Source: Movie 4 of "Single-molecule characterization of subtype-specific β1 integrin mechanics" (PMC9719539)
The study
The authors plate BJ-5ta cells (hTERT-immortalised human foreskin fibroblasts) on passivated glass carrying tension gauge tethers, short DNA duplexes that present an integrin ligand and rupture above a set force. The LDVP ligand is specific for integrin α4β1; the RGD ligand (cRGDfK) binds RGD-binding integrins. They ask how adhesion through each type affects cell spreading and force.

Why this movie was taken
Fibronectin contains binding sites for both integrin types, so the authors combined the two ligands. Cells were first plated for about one hour on LDVP tethers (54 pN tolerance); RGD tethers (54 pN), which can attach to the surface through biotin, were then added to the chamber. Single panel, label-free reflection interference contrast microscopy (RICM), live, 37 °C; dark regions are where the cell membrane is very close to the glass. The clock runs from 00:00 to 01:58 over 60 frames, probably hours:minutes (about 2 min per frame); the units and the exact moment of addition relative to 00:00 are not stated. Scale bar probably 10 µm, as in the matching figure.

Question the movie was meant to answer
Does a cell already spread on LDVP tethers change its contact area or shape after RGD tethers are added, and if so, how and when?

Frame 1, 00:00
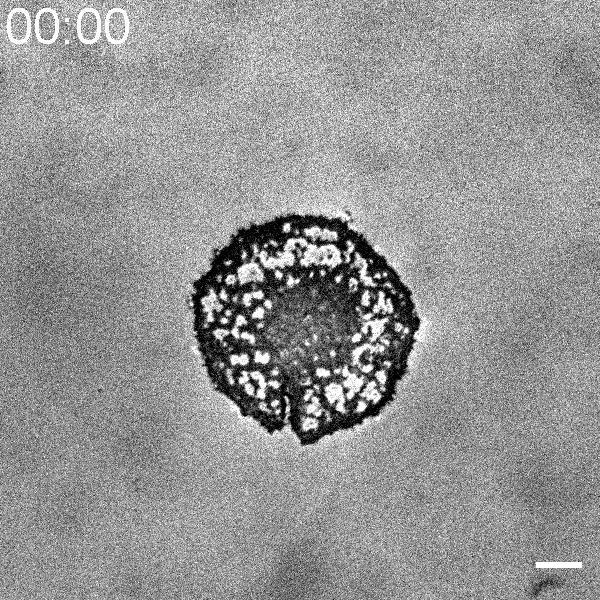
This fibroblast holds the glass through integrins, receptors that bind ligand outside and couple through adaptors such as talin to actin inside. Actin polymerisation pushes the edge outward, new integrin bonds secure it, and myosin pulls on those bonds. On passivated glass the cell can grip only the ligands provided: LDVP engages α4β1, while cRGDfK engages RGD-binding integrins, in fibroblasts typically αvβ3 and α5β1. Each 54 pN tether ruptures if pulled too hard, so a lasting footprint requires enough tethers to survive. The experiment asks whether giving an α4β1-attached cell a second integrin route restarts spreading or changes its shape.

At this point the cell is already spread but unpolarised, with a nearly circular footprint about 48 µm across (if the bar is 10 µm) and no dominant protrusion or tail. Its membrane lies closest to the glass in an almost continuous, finely ragged peripheral band, so adhesion is probably concentrated there. Inside the band, bright pockets mark membrane lifted off the glass between close contacts, and a more uniform central zone, perhaps beneath the nucleus, sits at an intermediate gap. One narrow cleft cuts inward where the margin has failed to adhere or has detached. RICM does not identify the integrins, and a single frame cannot show whether RGD has arrived or the edge is moving.

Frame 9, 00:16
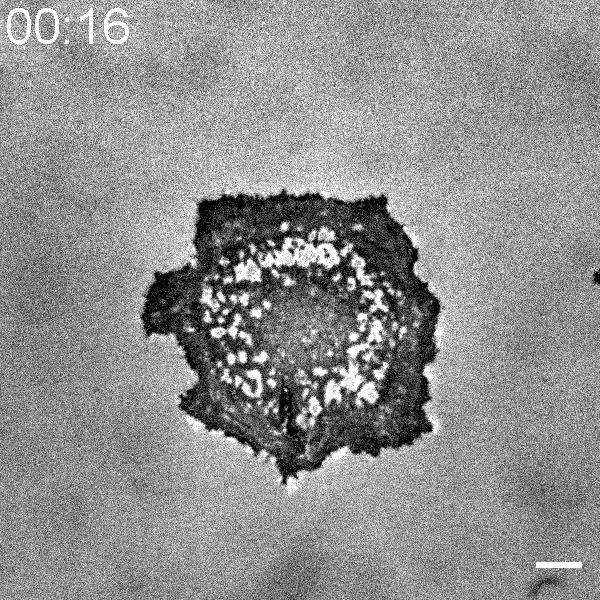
The fibroblast has restarted spreading around its whole perimeter, which fits RGD-binding integrins gaining new anchorage, although the frames cannot show when RGD arrived or exclude spontaneous spreading. The footprint gains only about 4% in the first 2 min, then the edge pushes outward on all sides, fastest at about 00:08–00:10, and slows along much of the margin after about 10–14 min. The contact area grows 1.6-fold, to about 63 µm across.

Actin polymerisation probably drives this as a broad lamella, with new bonds securing each advance; almost no contact is lost meanwhile. The inner ring of raised membrane pockets largely stays in place, so the cell adds close contact outside its old footprint. By 00:04 the new margin has joined across the cleft's mouth, and the membrane along the cleft then settles toward the glass, so that by 00:12–00:16 a narrow, mostly close-contact seam remains inside the cell.

The outline also becomes angular: corners and a blunt lobe protrude, with straight or concave edges between some of them. Firm adhesion at the corners with actomyosin tension between would produce this; faint streaks in the lamella near the cleft may be actin bundles. No single front dominates yet.

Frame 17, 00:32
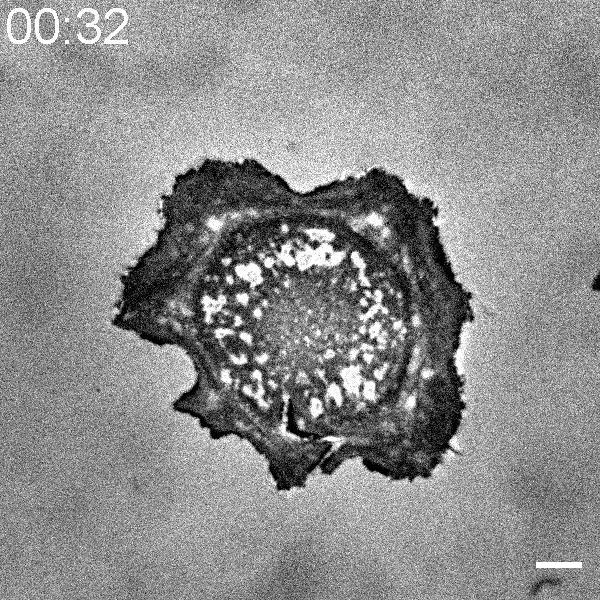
The fibroblast keeps adding contact at a nearly steady rate, about 65 µm² per minute with almost no loss, but growth is now confined to certain sectors. The upper, left and right lamella advances by up to 7 µm, and the footprint reaches 2.2 times its starting area and about 85 µm along its longest axis, while the lower-left edge barely moves. From about 00:18–00:22 two lobes push past the stretch of margin between them, which creeps outward by only 1–2 µm. This notch forms by unequal protrusion rather than retraction, probably with tensed actin spanning between well-anchored lobes.

Streaks parallel to the edge sharpen in the lamella, with membrane lifted off the glass beside them. They are probably contractile actin arcs or stress fibres, so myosin may be organising the new territory; membrane folding or cell thickness could also contribute. Inside them, a close-contact ring emerges near the 00:00 margin, possibly retained early adhesions.

From about 00:18–00:20 a crack runs sideways from the seam left by the cleft, and by 00:30–00:32 it is a continuous gap reaching toward the edge, so the join there is failing, probably under tension. RICM cannot assign these changes to RGD-binding integrins, though continued growth fits added anchorage.

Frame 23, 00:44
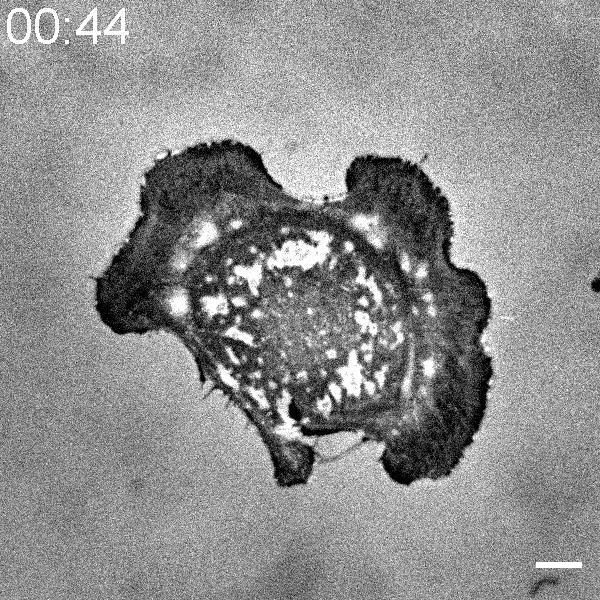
The fibroblast has moved from spreading outward to trading territory: some sectors keep advancing while the margin between them pulls in. Contact lost, negligible before, now runs at about half the rate of contact gained, so net area rises only about 8%. The upper-left, upper-right and right lamellae gain about 3–6 µm and become broad, smoother-edged fans, so the cell now spans about 93 µm. Actin polymerisation probably persists there, with new integrin bonds holding the advance.

From about 00:36 the lower-left spike shrinks, and by 00:44 it has withdrawn to a nearly straight edge, leaving short threads that are probably retraction fibres. The upper notch, which first formed by unequal protrusion, now also retracts about 3 µm and leaves small attached remnants. Myosin tension probably overcomes adhesion at these sites, whether by tether rupture, integrin release or adhesion disassembly.

The failing join beside the cleft parts completely, leaving a thin strand across the gap. The edge-parallel streaks largely fade from the fans, and raised membrane collects in patches at their bases, outside the 00:00 footprint. Several fans still compete, so the cell has no single front.

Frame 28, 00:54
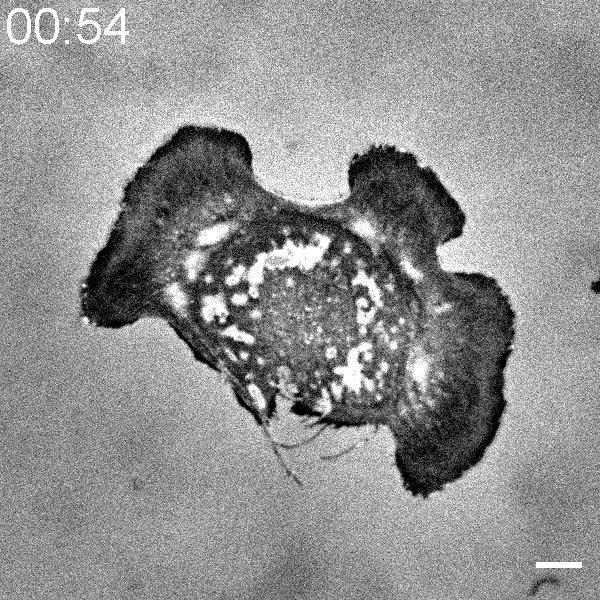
The fibroblast is concentrating its adhesion into three fans and giving up the margin between them. The stub beside the cleft narrows from its sides by 00:48, while its tip holds, and by 00:50 it is little more than a thread. By 00:54 the body edge has withdrawn about 10 µm or more, trailing long retraction fibres. The last-held tip suggests that a few strong attachments outlast the surrounding contacts; myosin tension probably peels those away, though tether rupture and adhesion disassembly look alike here.

The fans meanwhile gain about 2–5 µm, most on the right, where two bulges merge into one smooth arc. Its close-contact rim now stands out from a slightly higher interior, which could mark a lamellipodium with young adhesions ahead of a lamella. The indentation between the two right-hand fans deepens, partly by retracting.

The cell now spans about 98 µm, with opposing fans stretching it along one axis. The inner ring of raised membrane stays in position, but its small pockets are joining into fewer, larger patches, so the membrane under the body is being remodelled along with the periphery.

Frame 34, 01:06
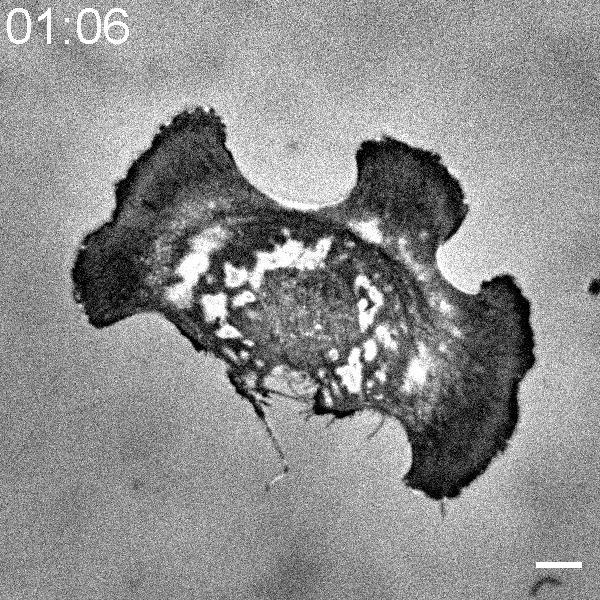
The fibroblast keeps its three fans but draws in their sides, so it gains reach by redistributing contact rather than spreading all around. The fan fronts advance about 2–4 µm, while the flanks facing the notches withdraw by a similar distance; contact gained and lost come close to balancing, and the span reaches about 103 µm. Protrusion probably persists at the fan tips, while tensed actin cables pull the poorly anchored margin into the smooth concave arcs now joining the fans. In other cells such arcs carry myosin II and reflect a balance of cable and cortical tension, although they can form without myosin IIA (PMC8391736). Arc-shaped streaks along the body near the right-hand fans become clearer, which fits such tension-bearing bundles.

The right fan keeps a distinct close-contact rim about 2 µm wide ahead of a slightly higher interior, so the front remains a different zone from the lamella behind it. The left fan's front becomes indented, splitting its advance into two lobes.

Beside the cleft, the body edge withdraws further, giving up part of the original footprint, and most retraction fibres shorten or vanish; one long fibre remains, kinked near its end by 01:06, perhaps where an anchor is giving way. Inner raised pockets keep fusing.

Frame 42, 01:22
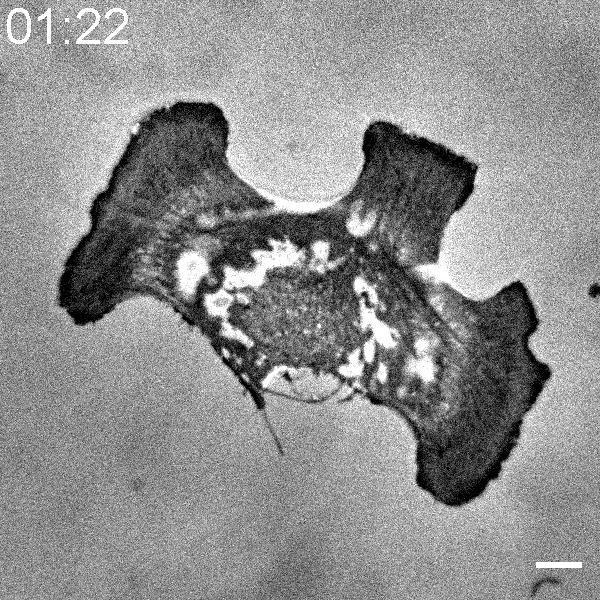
The fibroblast is putting its three arms under greater tension while their fronts still creep outward. The fans gain roughly 1–4 µm and the span reaches about 110 µm, yet contact area no longer rises, because loss now matches gain at about 25 µm² per minute. The left fan fills its indentation and recovers one continuous front, so that split was transient. The two right-hand fans instead become angular, with concave edges between projecting corners, from about 01:16 onward. Uneven anchorage probably pins the corners while tension draws in the margin between them.

The curved bundles beside the right-hand fans straighten, and fine streaks running from front toward body, faintly present earlier, sharpen at the fan bases. These are probably stress fibres or elongated adhesions aligning along the pull, although membrane folds could look similar. Between the right-hand fans, the notch deepens and its base lifts off the glass by 01:20–01:22. Under the body, the raised pockets fuse into a few large patches.

Near the cleft, the remaining stub loses close contact around 01:14, leaving thin strands across raised membrane. The long retraction fibre loses its kinked end, straightens and shortens, so its outermost anchor has probably released.

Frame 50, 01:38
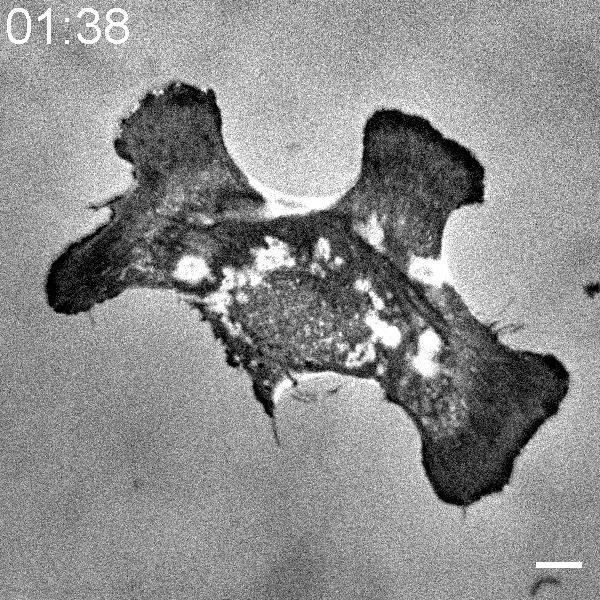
The fibroblast is breaking its wide fans into fewer, narrower attachments, while the surviving tips still advance about 2–5 µm and stretch it to roughly 116 µm. From about 01:26 the middle of the left fan's front withdraws, leaving a short retraction fibre and two diverging lobes, so this fan's earlier recovery of a single front was temporary. On the lower right fan, the upper corner shrinks to a ragged spike and then to thin fibres by 01:38, withdrawing up to 10 µm, while the neighbouring corner pushes outward and rounds up. Tension probably detaches the weaker anchors as actin protrusion continues at the stronger ones; tether rupture and adhesion turnover remain indistinguishable.

A straight, probably contractile, bundle along the body toward this fan becomes clearer. The inner ring, already fused into a few large patches, now shrinks as well: several patches fragment or flatten as membrane settles toward the glass. Beside the cleft, the strands fade and the body edge becomes a clean arc, while membrane at the base of the upper notch lifts further.

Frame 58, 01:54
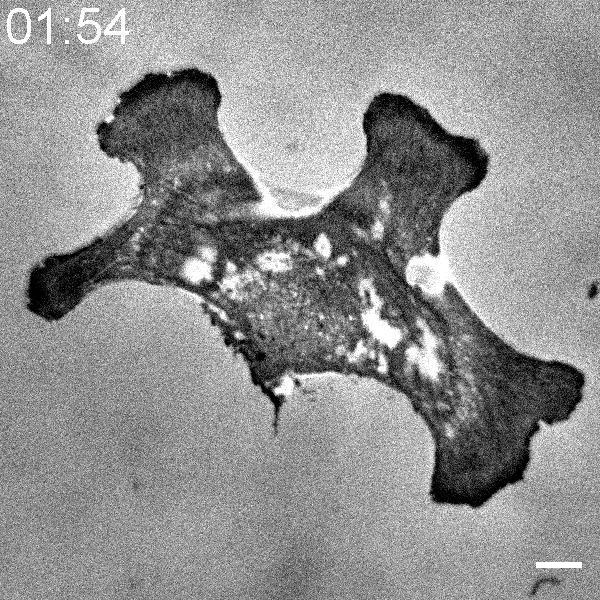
The fibroblast is turning its remaining broad fronts into narrow arms as it keeps stretching, now to about 124 µm. The left fan's two lobes advance about 3–4 µm apart while the margin between them retracts into a smooth arc and loses its retraction fibre. The lower lobe's stalk thins markedly behind a close-contact tip, with fine streaks along its axis, probably aligned actin bundles under tension.

The lower right fan first extends a nearly straight front, then from about 01:48 its middle withdraws as the right-hand corner pushes on; the lower corner stops and slips back about 1 µm after 01:50. This repeats the left fan's splitting, so a wide front seems unstable when tension rises between unevenly anchored corners. The upper lobes retain a dark rim ahead of a lighter interior, consistent with adhesion concentrating at the advancing edge.

Much of the inner ring's left side settles toward the glass, while raised pockets on the right persist and elongate. Contact is thus still being redistributed well after the early expansion, although RICM cannot assign it to either integrin.

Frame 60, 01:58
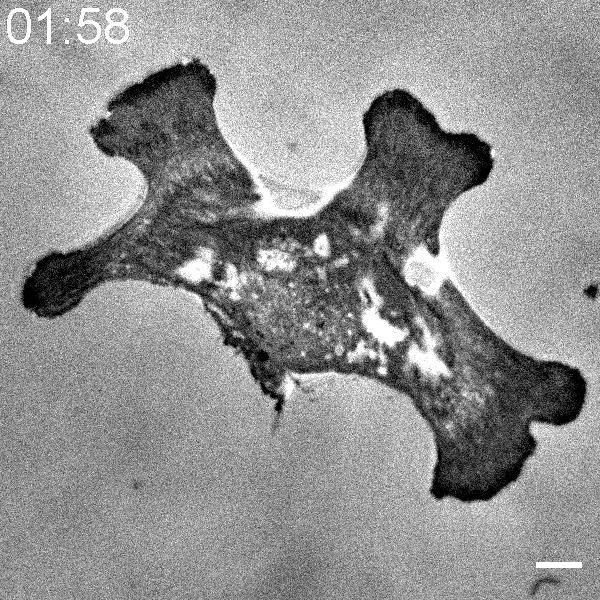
The fibroblast ends the movie still protruding at most of its tips and drawing in the margin between them, with no single front and a span of about 125 µm. The upper-left fan pushes one corner forward about 1–2 µm behind a close-contact rim, while its flank toward the lower lobe tightens into a smooth arc. Fine front-to-body streaks sharpen at its base, probably elongated adhesions or actin bundles aligning under tension.

On the lower right fan, the right-hand lobe advances and rounds up, while the lower lobe bulges about 1 µm into the notch between them but withdraws about as far at its own tip. The fan therefore stays split, with only a small local protrusion into the gap.

Across the movie, an LDVP-spread disc first enlarges all around, then becomes a multi-armed, tensed cell. This fits RGD-binding integrins adding stronger anchorage. The study's Movie 5 points the same way: over 40 min a cell on weaker LDVP tethers (33 pN) stays a rounded disc, while one on 54 pN RGD tethers makes an angular lamella. Those are single cells at different tether strengths, and with no marked addition time here the link remains likely rather than proven.

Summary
The fibroblast spreads by polymerising actin at its edge, anchoring each advance through integrins, and pulling on those anchors with myosin. Only the outcome of these steps, where membrane lies close to the glass, is visible here. At 00:00 the cell is an unpolarised disc about 48 µm across. It gains only about 4% in contact area over 2 min, then spreads all around, fastest at 00:08–00:10. Growth soon confines itself to certain sectors but stays near 65 µm² per minute, with almost no loss, until contact area reaches 2.2 times its start at 00:32.

From about 00:36 weaker margins retract, leaving fibres, while three fans advance. By 01:06 concave arcs, probably tensed actin cables, join these fans, and afterwards gain and loss nearly cancel at about 25 µm² per minute each. From about 01:26 the left fan splits, and from 01:48 the lower right one does; both stay split at 01:58. The span reaches about 125 µm. The cell thus shifts from adding contact to exchanging it, probably as contraction increasingly competes with protrusion. It never settles on a single front.

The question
Yes: the spread cell changes both area and shape. Outward growth is visible within minutes of 00:00; contact area is 2.2 times the starting value at 00:32 and about 2.5 times at 01:58. The outline goes from disc (00:00) to angular lamella (00:32), three fans (01:06) and narrow arms (01:38–01:58).

The movie answers the question partly. It shows when and how this cell changes, but the moment of RGD addition is unmarked, no long baseline precedes growth, and no LDVP-only cell runs alongside. The study's Movie 5 gives an indirect comparison: a cell on LDVP tethers alone (33 pN) stays a rounded disc whose area has nearly levelled off by 40 min, while a cell on 54 pN RGD tethers makes an angular lamella much like this one at 00:16–00:32. Those are single cells at different tether strengths. RICM shows neither integrin identity nor force. Engagement of RGD-binding integrins is therefore the likely explanation rather than a demonstrated one.

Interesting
1. The cell keeps only a partial and fading trace of its LDVP footprint. About two thirds of the originally raised membrane is still raised at 00:32, half at 00:54 and a third at 01:22, as small pockets fuse into a few large patches; new raised patches form outside the old boundary from about 00:24. By 01:58 the cell has vacated about a quarter of its original footprint, mostly beside the cleft. The changes are clear; the cause is a guess. Tension may peel the older α4β1 contacts, or LDVP tethers there may already be ruptured. LDVP and RGD tethers with different fluorescent rupture reporters would separate these.

2. Wide fans split when their middle withdraws between corners (left from about 01:26, lower right from 01:48). I am confident of the pattern, less so that tension drives it. Imaging actin and paxillin during mild myosin inhibition should show whether fans stay whole; 54 pN versus unbreakable tethers would test anchor rupture.

3. After 00:32 the span grows by nearly half (85 to 125 µm) while area rises only about 14%, mostly before 01:06. Contact turnover continues throughout, so the plateau is a balance rather than a halt, perhaps set by a limit on membrane, actin or anchorage. Confidence in the balance is good for this cell, low for its cause. Segmenting many cells, with a membrane-tension probe and varied RGD density, would test this.

